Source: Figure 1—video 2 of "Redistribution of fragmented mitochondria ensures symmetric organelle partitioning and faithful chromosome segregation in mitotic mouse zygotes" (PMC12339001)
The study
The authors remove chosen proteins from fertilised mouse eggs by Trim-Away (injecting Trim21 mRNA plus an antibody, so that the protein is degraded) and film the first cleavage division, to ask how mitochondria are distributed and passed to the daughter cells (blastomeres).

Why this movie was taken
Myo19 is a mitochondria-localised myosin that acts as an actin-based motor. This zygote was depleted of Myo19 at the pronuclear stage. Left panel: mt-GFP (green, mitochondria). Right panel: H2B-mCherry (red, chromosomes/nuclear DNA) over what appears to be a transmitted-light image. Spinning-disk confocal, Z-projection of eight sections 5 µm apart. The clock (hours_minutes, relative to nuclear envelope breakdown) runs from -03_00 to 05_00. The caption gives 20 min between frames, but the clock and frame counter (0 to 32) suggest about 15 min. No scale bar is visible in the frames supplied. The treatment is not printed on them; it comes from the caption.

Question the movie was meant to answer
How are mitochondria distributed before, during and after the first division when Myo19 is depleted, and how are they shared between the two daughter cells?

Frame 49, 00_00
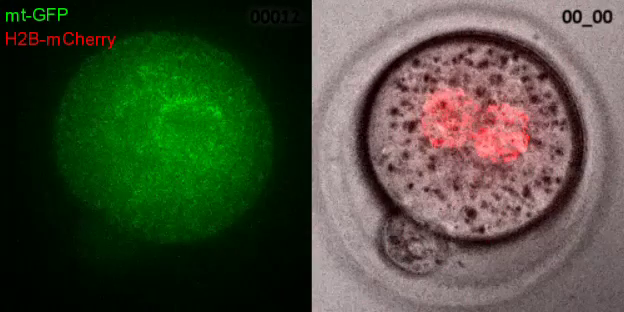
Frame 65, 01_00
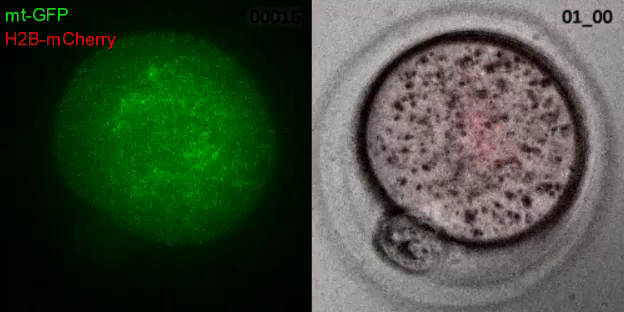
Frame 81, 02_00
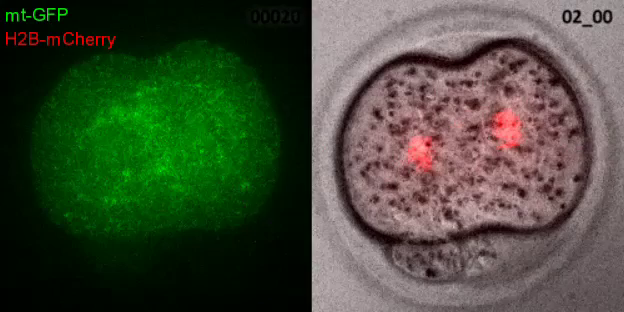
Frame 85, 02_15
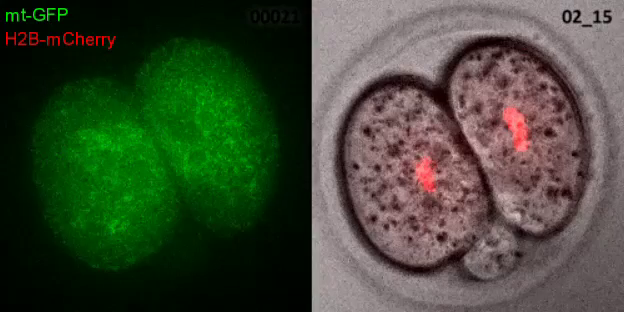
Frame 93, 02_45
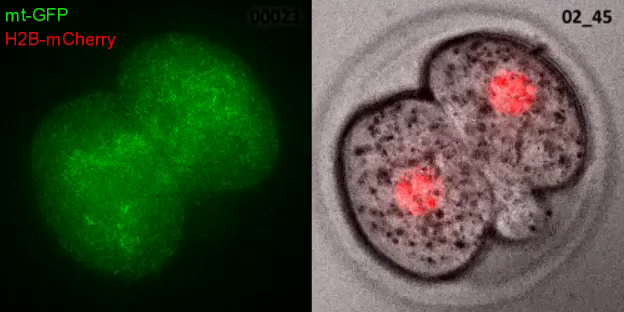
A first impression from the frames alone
The lone mitotic mitochondrial clump lies close to where the deeper furrow later cuts in. Seen: a compact mt-GFP clump appears by 00_15, before a metaphase plate exists, and stays almost fixed until 01_45. Judged by eye, it lies close to the outward extension of the later plate. At 02_00 the deeper cleavage notch forms just outside that position, and the clump is no longer distinct. Notes 4 and 5 record the clump and the furrow but do not connect them. Established: the anaphase spindle normally sets the furrow site, and actin can hold or cluster mitochondria. Inference: the clump may mark a local actin-rich or stiff region that also biases spindle orientation or furrowing. Alternatively, the furrow may disperse mitochondria left outside the spindle. Coincidence in one embryo is quite possible.

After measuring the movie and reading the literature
Mitochondrial clump near cleavage site: likely coincidence
In one fertilised mouse egg depleted of Myo19, a small clump of mitochondria gathers as the nuclei break down, the chromosome plate later turns to line up with it, and the cell starts to pinch nearby; with one egg and mixed results in two other films, this is probably chance.

What cannot be tested comes first: there is one Myo19-depleted embryo, one projection, and no actin or microtubule label, so cause is out of reach.

What is seen (1 of 1 embryo). When the two pronuclei break down, a compact knot of mitochondria gathers between the forming spindle and the cell surface. It is the brightest feature outside the spindle region from 00_15 to 01_45 (z 9.8-15.7 against 4-8.5 for others), nearly motionless, with no matching vesicle in transmitted light. A faint precursor is present at -00_15. The chromosomes first lie along the old pronuclear axis, about 60 degrees away. They then turn into a plate whose line passes within 2.4 pixels of the knot by 01_15 and 0.7 by 01_45. At 02_00 the upper furrow notch forms at 92-99 degrees, beside the knot's last direction of 98-102. The first reader's geometry holds, and the order is sharper than stated: knot, plate, furrow.

What weakens the link. The notch is where plate and anaphase axis put it, so the knot predicts nothing extra. It lies about 15 micrometres from the projected edge if the zygote is 80 micrometres wide (assumed), at unknown depth. The upper notch is clearly deeper at one time point only; an off-centre spindle or the polar body could explain that (inference). A random spot lies within 3 degrees of the plate line 3.3% of the time, and the pair was picked after the fact.

Other films. Two of five were measured, with seven peaks each. In the control, 2 of 7 lie within 22 degrees of a furrow end. In a Drp1-depleted zygote, 5 of 7 do at the later time point, which goes against chance; but of its four outer clumps, three are near the furrow at that time and none at 02_00, so the result depends on segmentation. In the main embryo a weaker peak also lies near the lower notch. These are inconclusive.

In print. The authors' figure shows the clump at 01:40 without comment and the text reports symmetric sharing after Myo19 depletion. HeLa mitochondria gather at the furrow, but after anaphase onset and by microtubules. In mouse zygotes, where chromosomes merge specifies the division plane. My searches found no paper relating a pre-anaphase mitochondrial clump to the mouse first furrow.

Verdict. Seen: clump, rotation, alignment, brief one-sided furrow. Inferred: coincidence, about 70%. A shared actin or microtubule-organising site is possible, about 14%; the strong pre-marking reading is about 5%, overlapping it. Clump-to-plate angles in about 20 control and 20 depleted zygotes, with full-depth stacks and actin and tubulin probes, would decide.

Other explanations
1. Shared cause (about 14%): an actin-dense region or a stray microtubule-organising centre holds mitochondria and also influences spindle rotation. For: clump appears at nuclear envelope breakdown and is static; the source correlates mitochondria with F-actin most strongly at metaphase (Fig 1D-E), and its LatA panel shows a compact phalloidin-positive clump near the cell edge after actin disruption (Fig 1-supp 1E); the plate turns about 60 deg to end on the clump line. Against: no actin or tubulin channel; going from the pronuclear axis to a plate roughly perpendicular to it is the ordinary route, although the final plate is about 27 deg from exact perpendicular in projection.
2. Clump directly biases furrow site or depth (about 3%). Against: projected 15 um gap, furrow explained by the plate, depth asymmetry lost by 02_15.
3. Depth difference alone: off-centre spindle or hindrance by the polar body (about 60% for that sub-question, compatible with coincidence). Metaphase chromosomes are about 8 px off-centre towards the deeper side; the polar body sits against the lower side. Untested.
4. Ingression disperses the clump: the loss coincides with 02_00, but reshaping, flow, movement out of the sampled planes or general dispersal fit equally.
5. Artefact such as debris or vacuole (about 3%): reproduced over seven measured acquisitions, lost at anaphase, no transmitted-light counterpart.
6. Specific effect of Myo19 loss: one treated embryo, and the paper reports no distribution change. Items 4 and 6 and unlisted causes hold the remainder.

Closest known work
Nearest: PMC12339001 (source, opened): same embryo pictured; Drp1 loss gives large central aggregates that separate two spindles, with extra furrows. Same: mitochondrial position tied to division geometry. Left as new: only the observed order in one embryo, a small subcortical clump first, then a plate turning onto its line, then a notch beside it. 
PMC3749163 (opened): HeLa mitochondria move to the furrow after anaphase onset, by microtubules, not actin. Differs: evenly distributed at metaphase. 
PMC4725770 (opened): mouse zygote spindle centring by F-actin; chromosome merging position specifies the division plane; no mitochondrial clump in the passages read. 
PMC3226660 (opened): clam sperm mitochondria aggregate close to the first furrow; different animal, source and mechanism. 
PMC5062000 (opened): review; mouse first cleavage almost exclusively meridional. 
Seen in search only: PMC4228054 and PMC8186483 (Myo19 loss, asymmetric mitochondrial partition in cultured cells), PMC9619047 (Miro1-null oocytes, perinuclear and cortical aggregates), PMC12013513 (unilateral furrowing, worm zygote).

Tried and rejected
Artefact: rejected, seven measured acquisitions and no bright-field object. First notch measurement rejected because the text mask cut the cell outline; redone at five thresholds. Frame 65 plate orientation dropped (red almost absent). Drp1 fig3-video1 furrow: two time points give opposite answers (0 of 4 versus 3 of 4 outer clumps within 22 deg), so not used as evidence either way; the 22 deg cut is post hoc. My earlier draft called this embryo evidence for chance; that was too strong. Tracking the clump into 02_00 failed. Angles in fig3-video2, fig5-video1, fig5-video2 not measured: small panels, lost mt-GFP near anaphase, or multiple furrows. Depth not recoverable from a projection.

